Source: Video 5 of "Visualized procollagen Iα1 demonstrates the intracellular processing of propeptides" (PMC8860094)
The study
The authors insert two fluorescent proteins into the human type I pre-procollagen α1 chain and film living cultured cells to follow how different parts of the molecule are handled, in NIH3T3 fibroblasts and in hepatic stellate cell clones.

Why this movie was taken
It shows CFSC-5H cells, a hepatic stellate cell clone from a CCl4-induced cirrhotic rat liver, described as constitutively activated, high in collagen production and unresponsive to TGF-β. They express the construct Gr-CC: GFP (green) lies in the repeating structure domain of collagen, and mCherry (red) in the C-propeptide. Where both signals overlap, the merge looks yellow; green or red alone means one tag without the other. Single merged panel between black side bars, Zeiss LSM780 confocal time-lapse; the caption gives magnification ×10. No TGF-β treatment is mentioned. No clock or scale bar is visible in the two frames supplied, and the frame interval is not stated.

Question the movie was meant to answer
Where in these cells are the green and red signals, do they coincide or separate, and how does their distribution change over time?

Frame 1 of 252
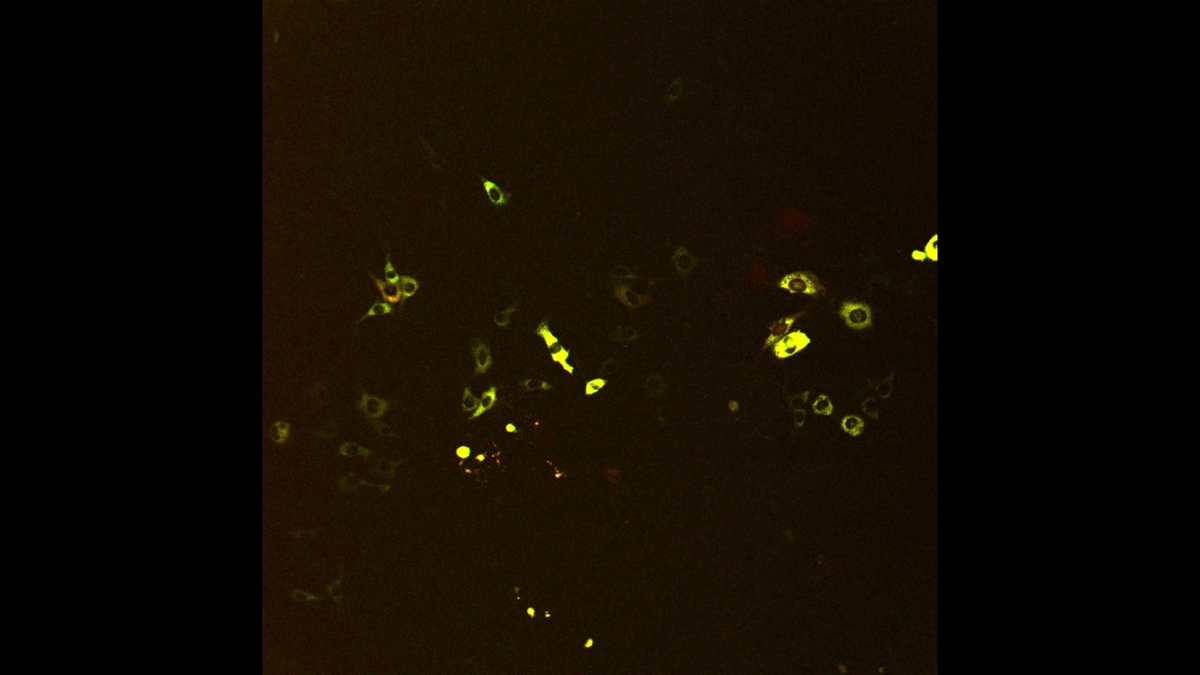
These hepatic stellate cells are collagen producers from a cirrhotic liver, and here they also make tagged human procollagen α1(I). Such chains are normally threaded into the endoplasmic reticulum, where C-propeptides bring three chains together before the triple helix zips up. Procollagen then passes through the Golgi, and proteinases remove the propeptides around or after secretion, allowing fibrils to form. GFP follows the repeating domain and mCherry the C-propeptide, so the movie can test whether the two parts travel together or separate.

At the start, most expressing cells hold both tags in the cytoplasm around a dark nucleus, as expected for largely uncleaved procollagen in the secretory pathway, probably mainly the ER. Expression varies widely between spindle-shaped and rounder cells, and saturation in the brightest could hide unequal tags. The balance already differs: one isolated cell favours GFP, while a cell within a tight cluster favours mCherry. Cleavage could explain this, but so could slower mCherry maturation or GFP quenching in acidic lysosomes. Two neighbouring cells also carry mCherry over the nuclear area, clearly in excess of GFP in only one of them. Close by, two faint, cell-sized patches show mCherry with no detectable GFP; they could be cells holding C-propeptide, or autofluorescence. Compact, intense bodies are probably rounded or dying cells, and the mCherry-leaning specks beside them may be their fragments or released material. No fibrils are evident at this magnification.

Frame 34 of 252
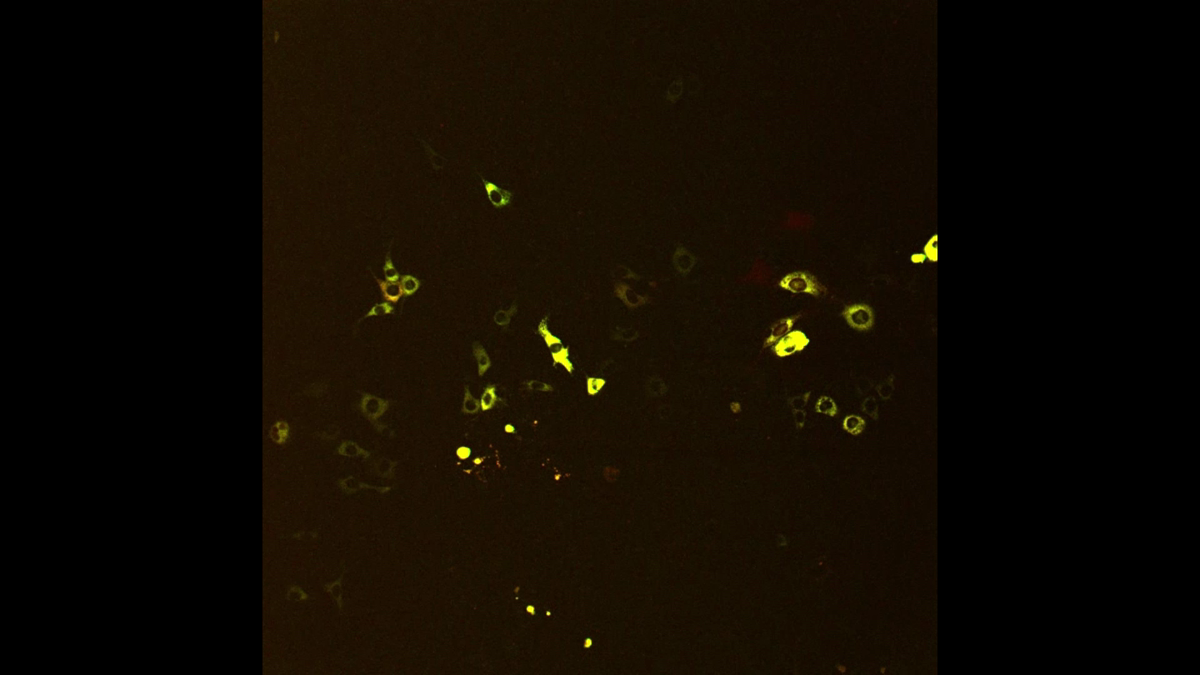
The living cells keep remodelling their shape while each holds its own balance of the two tags, so most labelled procollagen still appears to be in the secretory pathway with both parts together. One very bright cell broadens from a lens into a triangle, probably by extending and retracting adhesive edges, and the brighter cell of a neighbouring pair draws in the tail it had laid along its partner and becomes more compact. Their signal still surrounds a dark nucleus.

The isolated cell still favours GFP and the middle cell of the cluster still favours mCherry. These differences are therefore stable over this interval, as steady synthesis balanced by secretion or degradation could produce, but they do not reveal whether cleavage causes them.

Most compact bright bodies scarcely move, consistent with dead or dying cells, but one beside the largest body shifts by more than half its own width toward it, so it may be crawling or being dragged by an unlabelled cell. The mCherry-leaning specks remain grouped with only small shifts, which argues against freely drifting debris. They may be stuck to the substrate or held in lysosomes of unlabelled cells, where acidity would dim GFP. No fibrils have become visible.

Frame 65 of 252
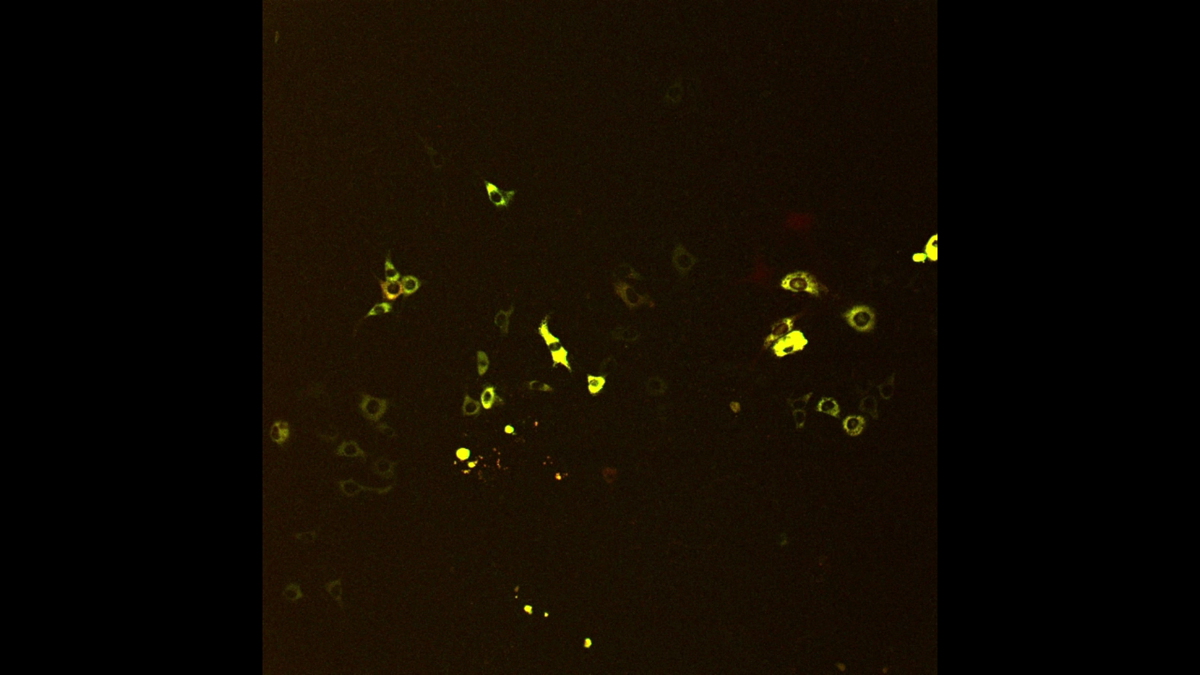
The stellate cells keep changing their edges without visibly re-sorting the tags, suggesting that the procollagen-filled secretory pathway is carried along as the cytoplasm changes shape. The isolated GFP-favouring cell pushes out a blunt, forked extension opposite its tapered end. A moderately bright cell above the neighbouring pair gradually draws in its pointed ends and becomes a compact oval, while the very bright triangular cell becomes blunter and more irregular. Such local extension and retraction probably reflects actin-driven protrusion and actomyosin contraction, which are prominent in activated stellate cells in other work, though neither is labelled here.

Both tags still surround dark nuclei in most cells, and the middle cell of the cluster remains mCherry-weighted beside its GFP-richer neighbours. The imbalance therefore seems to be a lasting property of individual cells rather than a brief pulse of cleavage or release. The mCherry-leaning specks shift slightly but stay in their groups, so attachment or uptake remains possible. The mobile compact body closes up against the largest one, having moved about one and a half of its own widths since the start. No labelled fibrils appear, which at this magnification does not rule out secretion.

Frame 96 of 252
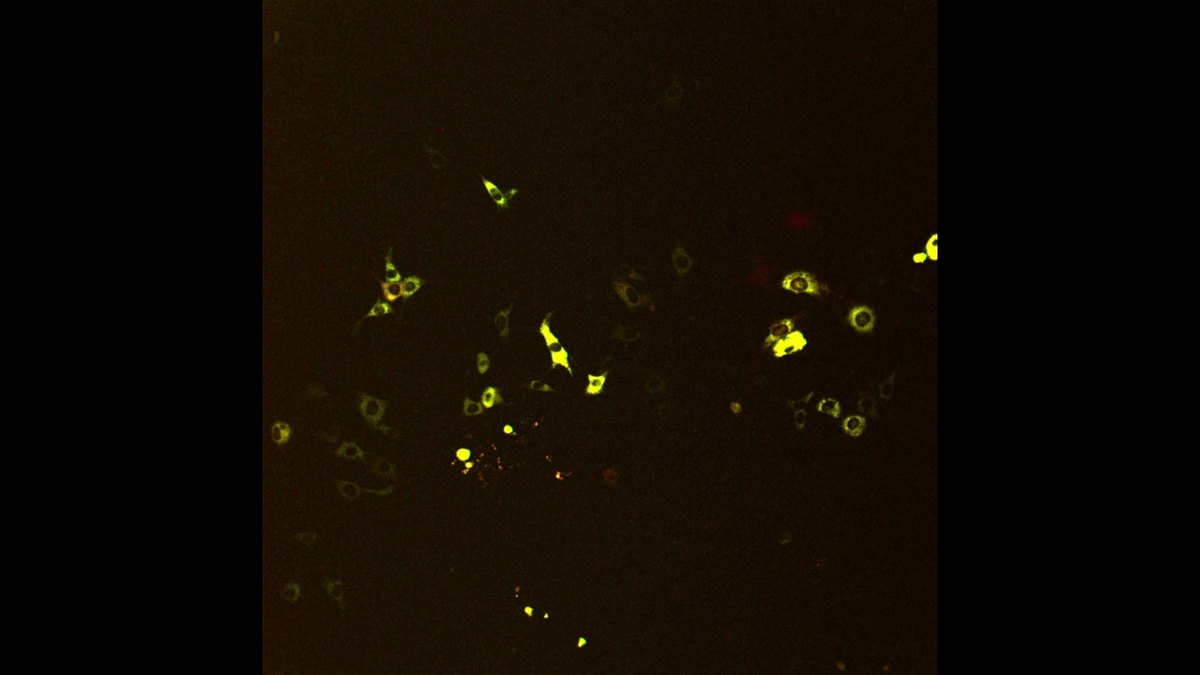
The stellate cells keep redistributing adhesion and contraction locally while their procollagen tags stay together. The isolated GFP-favouring cell narrows into a spindle, and its blunt fork thins to a single angled side process. The very bright, formerly triangular cell draws out pointed corners around a clearer dark nucleus, as if its edge were pulled between several probable adhesion sites. In the cluster, the rounded right-hand cell extends a tip, while a ring-like cell on the far side of the field loses its pointed end. Cells thus spread and retract independently, without a shared wave of migration.

The mCherry-weighted middle cell and its GFP-richer neighbours keep their contrast, further weakening the idea of a brief cleavage pulse. The specks shift only locally, and no fibrils appear.

A second compact body begins to move: the one nearest the bottom edge stays put at first, flattens, then shifts by most of its own width. It may be a living rounded cell, or a dead one that has come loose.

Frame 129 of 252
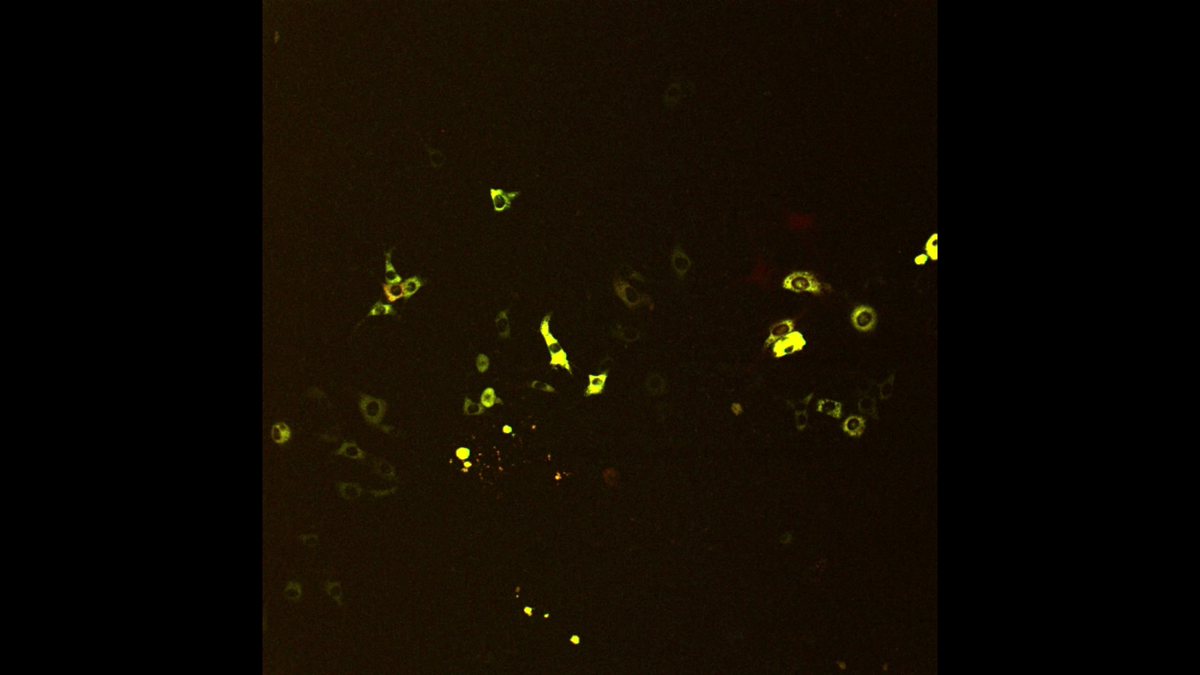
The isolated GFP-favouring cell pulls in one end, and its labelled secretory pathway repacks with the cytoplasm. It holds its spindle shape at first, then its long tip collapses between two successive recorded images and the cell settles into a compact triangle, keeping its side process. This abrupt step after a slow phase suggests that an adhesion let go under actomyosin tension. The brightest signal now fills the blunt corner where the tip withdrew, with a thinner rim around the nucleus. GFP still dominates there, so this looks like crowding or thickening of ER-rich cytoplasm, not new separation of the tags.

Elsewhere, a small cell in the group near the ring-like cell spreads into a four-cornered shape. The cluster's middle cell has lost the thin tip it once extended but stays mCherry-weighted, and no fibrils appear.

The compact body nearest the bottom edge rounds up and creeps steadily in one direction while its neighbours stay put. Field drift is therefore unlikely, but slow crawling and passive displacement both remain possible.

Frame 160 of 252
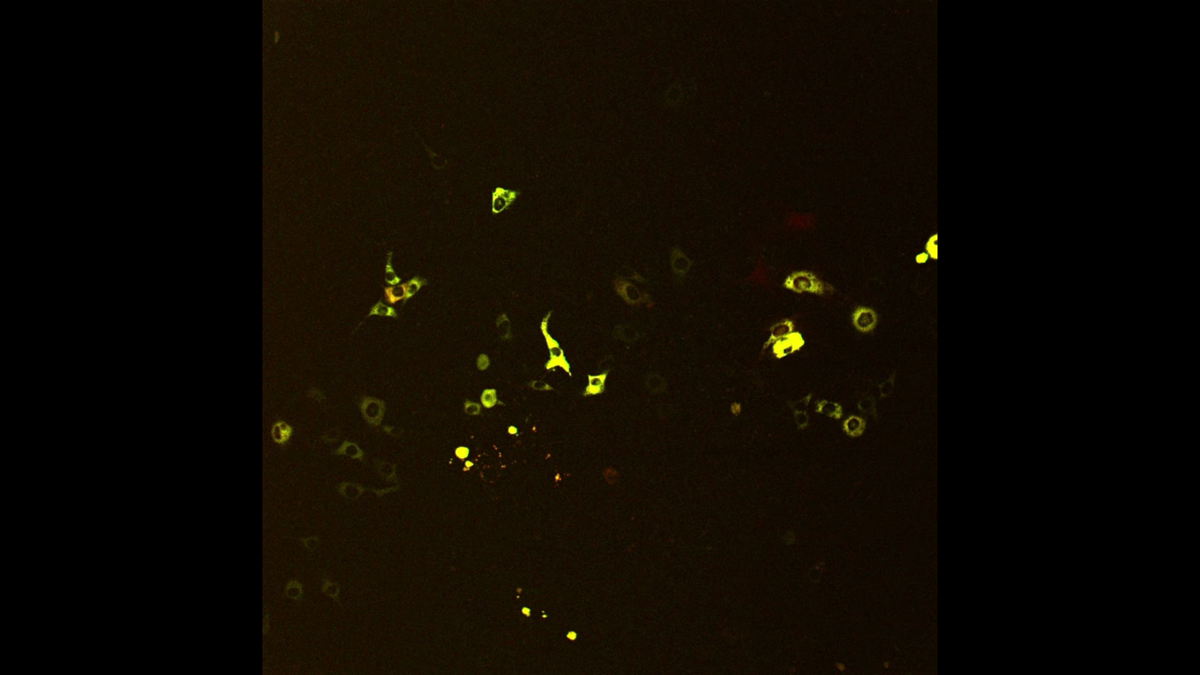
The isolated GFP-favouring cell re-spreads after its retraction, and its labelled secretory pathway loosens with it. Signal crowded into the blunt corner extends along the upper edge toward the side process, filling out a broader triangle around the nucleus. The change is gradual, unlike the quick collapse before it, as expected if new adhesions form one by one. The cell also brightens, with both tags rising by about 30% in total while most other cells change much less. It may be making tagged procollagen faster than it secretes or degrades it, although flattening into the focal plane could contribute. GFP still dominates, which supports the earlier view that the bright corner was crowded cytoplasm rather than separated tags.

The bright spindle cell thins its long upper process while its opposite end broadens into a fork. The four-cornered cell near the ring-like cell keeps the area it gained, so its spreading has lasted.

Many mCherry-leaning specks trace a loose ring around a dark centre. This fits lysosomes around the nucleus of an unlabelled cell that took up debris, although chance grouping is possible. The body nearest the bottom edge keeps creeping the same way, and another beside the specks shifts steadily in a different direction. No fibrils are visible.

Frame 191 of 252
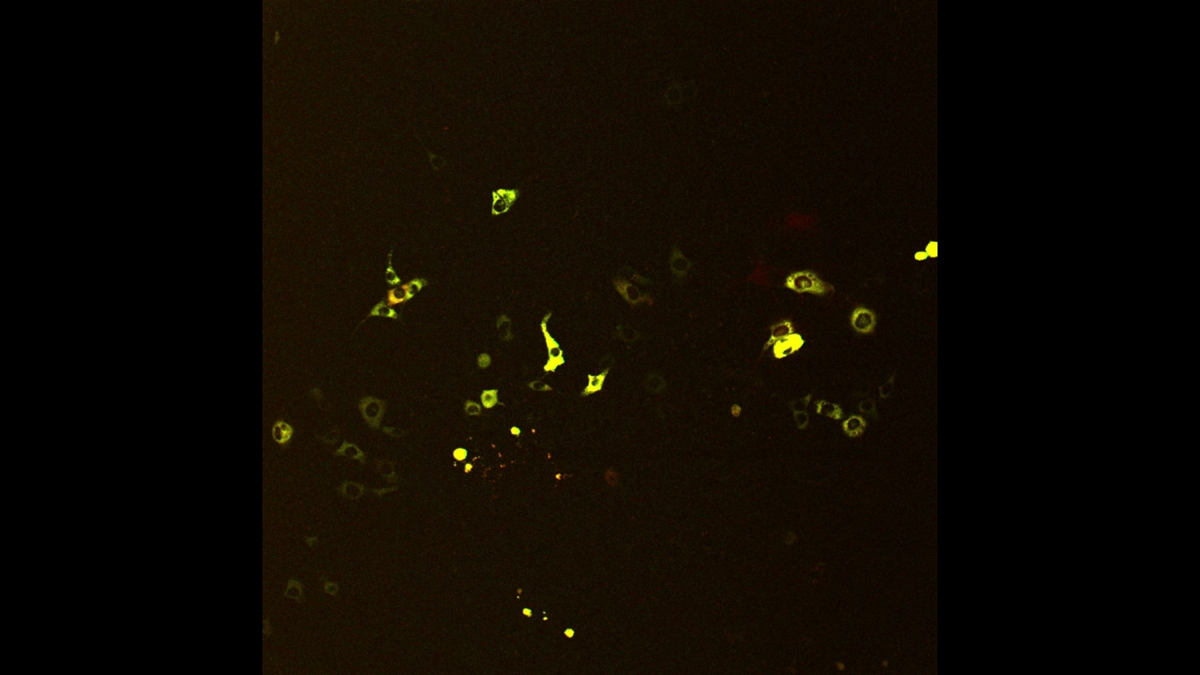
The bright spindle cell gives up one of its two footholds, and its labelled secretory pathway draws back with the cytoplasm. Its forked end persists at first, then the longer prong shortens over a few recorded images, leaving a blunt end around the surviving foot while the opposite process stays extended. As with the isolated cell earlier, probable adhesion release under actomyosin tension fits this sequence, although the retraction is less abrupt. Its neighbour gradually changes from a squat four-cornered shape into a slanted spindle, so the two cells are not contracting together.

Both tags move as one through these changes. In the isolated cell a straight, label-free channel opens beside the nucleus and splits the procollagen-filled cytoplasm, perhaps where a cytoskeletal bundle excludes ER. That cell remains GFP-rich, but less so than at the start: mCherry relative to GFP has risen from about 0.6 to 0.7. The cluster's middle cell stays mCherry-weighted as it narrows and lines up with its right-hand neighbour. No fibrils are visible.

The ring of mCherry-leaning specks loosens into a scatter, so it is weaker evidence for a perinuclear lysosome ring, though a hidden cell could have moved or changed shape. Two compact bodies flanking the specks shift slightly apart, which argues against field drift, and the one nearest the bottom edge keeps creeping.

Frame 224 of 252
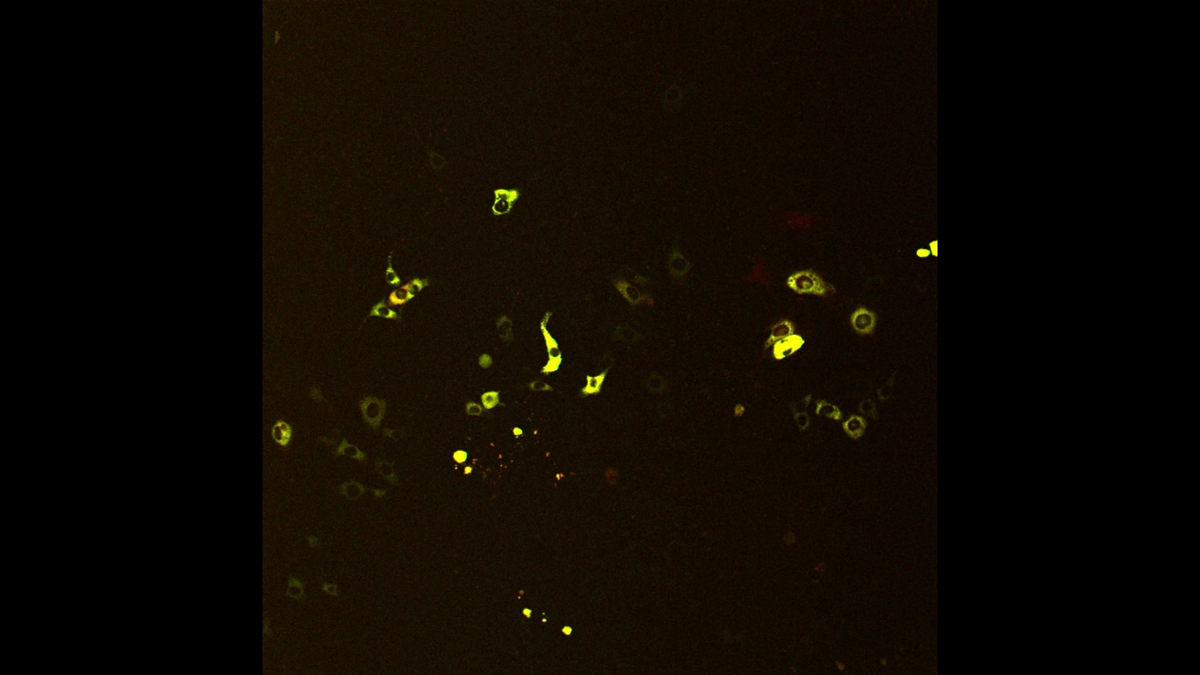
The stellate cells mostly smooth and hold their outlines in this quieter interval, while labelled procollagen keeps its place in the cytoplasm. The isolated GFP-rich cell gradually rounds its lower end, leaving a thin labelled rim around the dark nucleus and a thick cap toward the side process. That cap probably marks where most ER-rich cytoplasm now sits; it could include Golgi, but no organelle marker separates the two. The label-free channel closes, and a small labelled patch brightens inside the nuclear outline, perhaps ER in a fold of the nuclear envelope or lying over the nucleus. The bright spindle cell has not rebuilt its lost prong: its blunt end becomes smoother while the opposite process stays out. Near a faint ring-like cell, a labelled strip shortens into a small wedge; it shows no nucleus, so it may be that cell's retracting or detached process rather than a separate cell.

The cluster's middle cell remains mCherry-weighted, and no fibrils appear. The isolated cell, by contrast, keeps drifting toward balance as its total signal grows. mCherry matures more slowly than GFP (shown in yeast, PMC5802385), so an ageing pool of intact molecules could produce this, but loss of the GFP-tagged domain while C-propeptide stays behind would look the same. The body nearest the bottom edge keeps creeping, only slightly now.

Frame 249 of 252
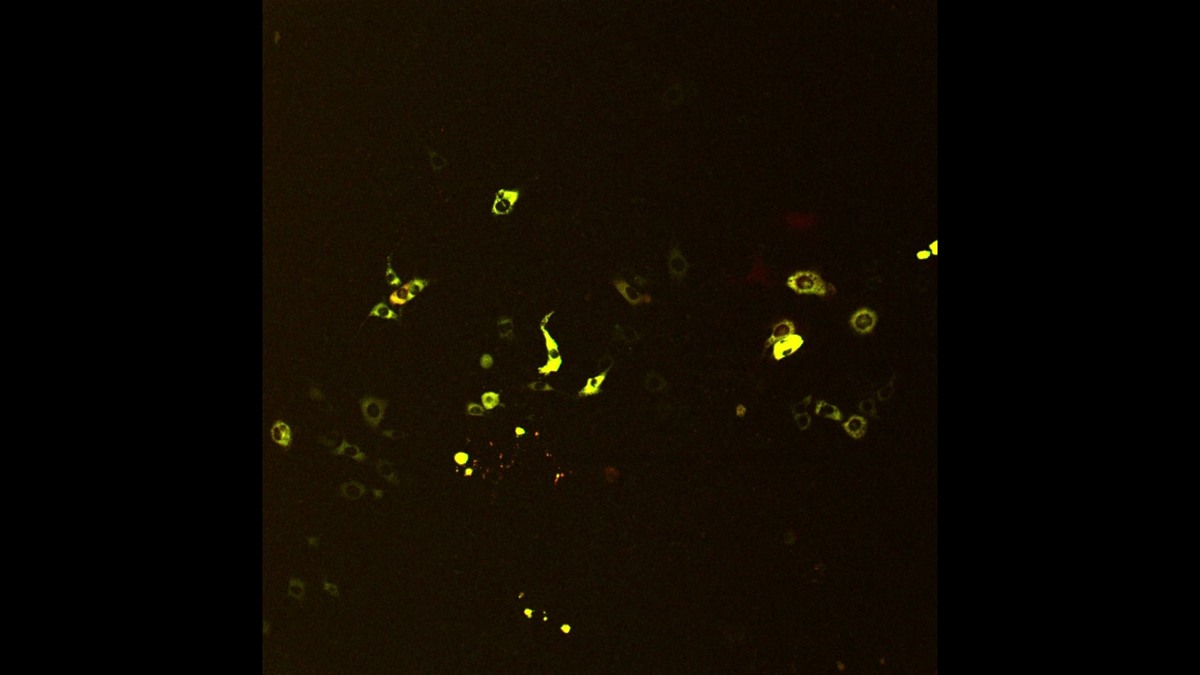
The bright spindle cell begins to enlarge its surviving foothold, and its procollagen-filled cytoplasm follows. The side that lost its prong stays smooth, while the opposite corner of the blunt end pushes out a short, ragged sideways foot late in the interval and the long process thins and bends. Slow protrusion with new adhesions forming probably explains this, so the cell is spreading in a new direction instead of replacing the foothold it lost. Its neighbour stretches into a narrower slanted spindle. In the isolated GFP-rich cell, the thick cap shifts from the top of the nucleus to its side, a dark vacuole-like gap opens where label thinned, and the patch over the nucleus sharpens into a bar, as an ER-lined nuclear fold might appear. Both tags follow these changes, suggesting that ER-rich cytoplasm repacks without them separating locally.

The cluster's middle cell stays mCherry-weighted. The two faint, cell-sized patches beside the cells with mCherry over their nuclei still show mCherry with no detectable GFP, unchanged since the start; they could be cells retaining or taking up C-propeptide, or autofluorescence. With no fibrils visible, the movie shows mostly coincident tags with lasting cell-to-cell differences and one slow change in balance, but does not show where cleavage occurs.

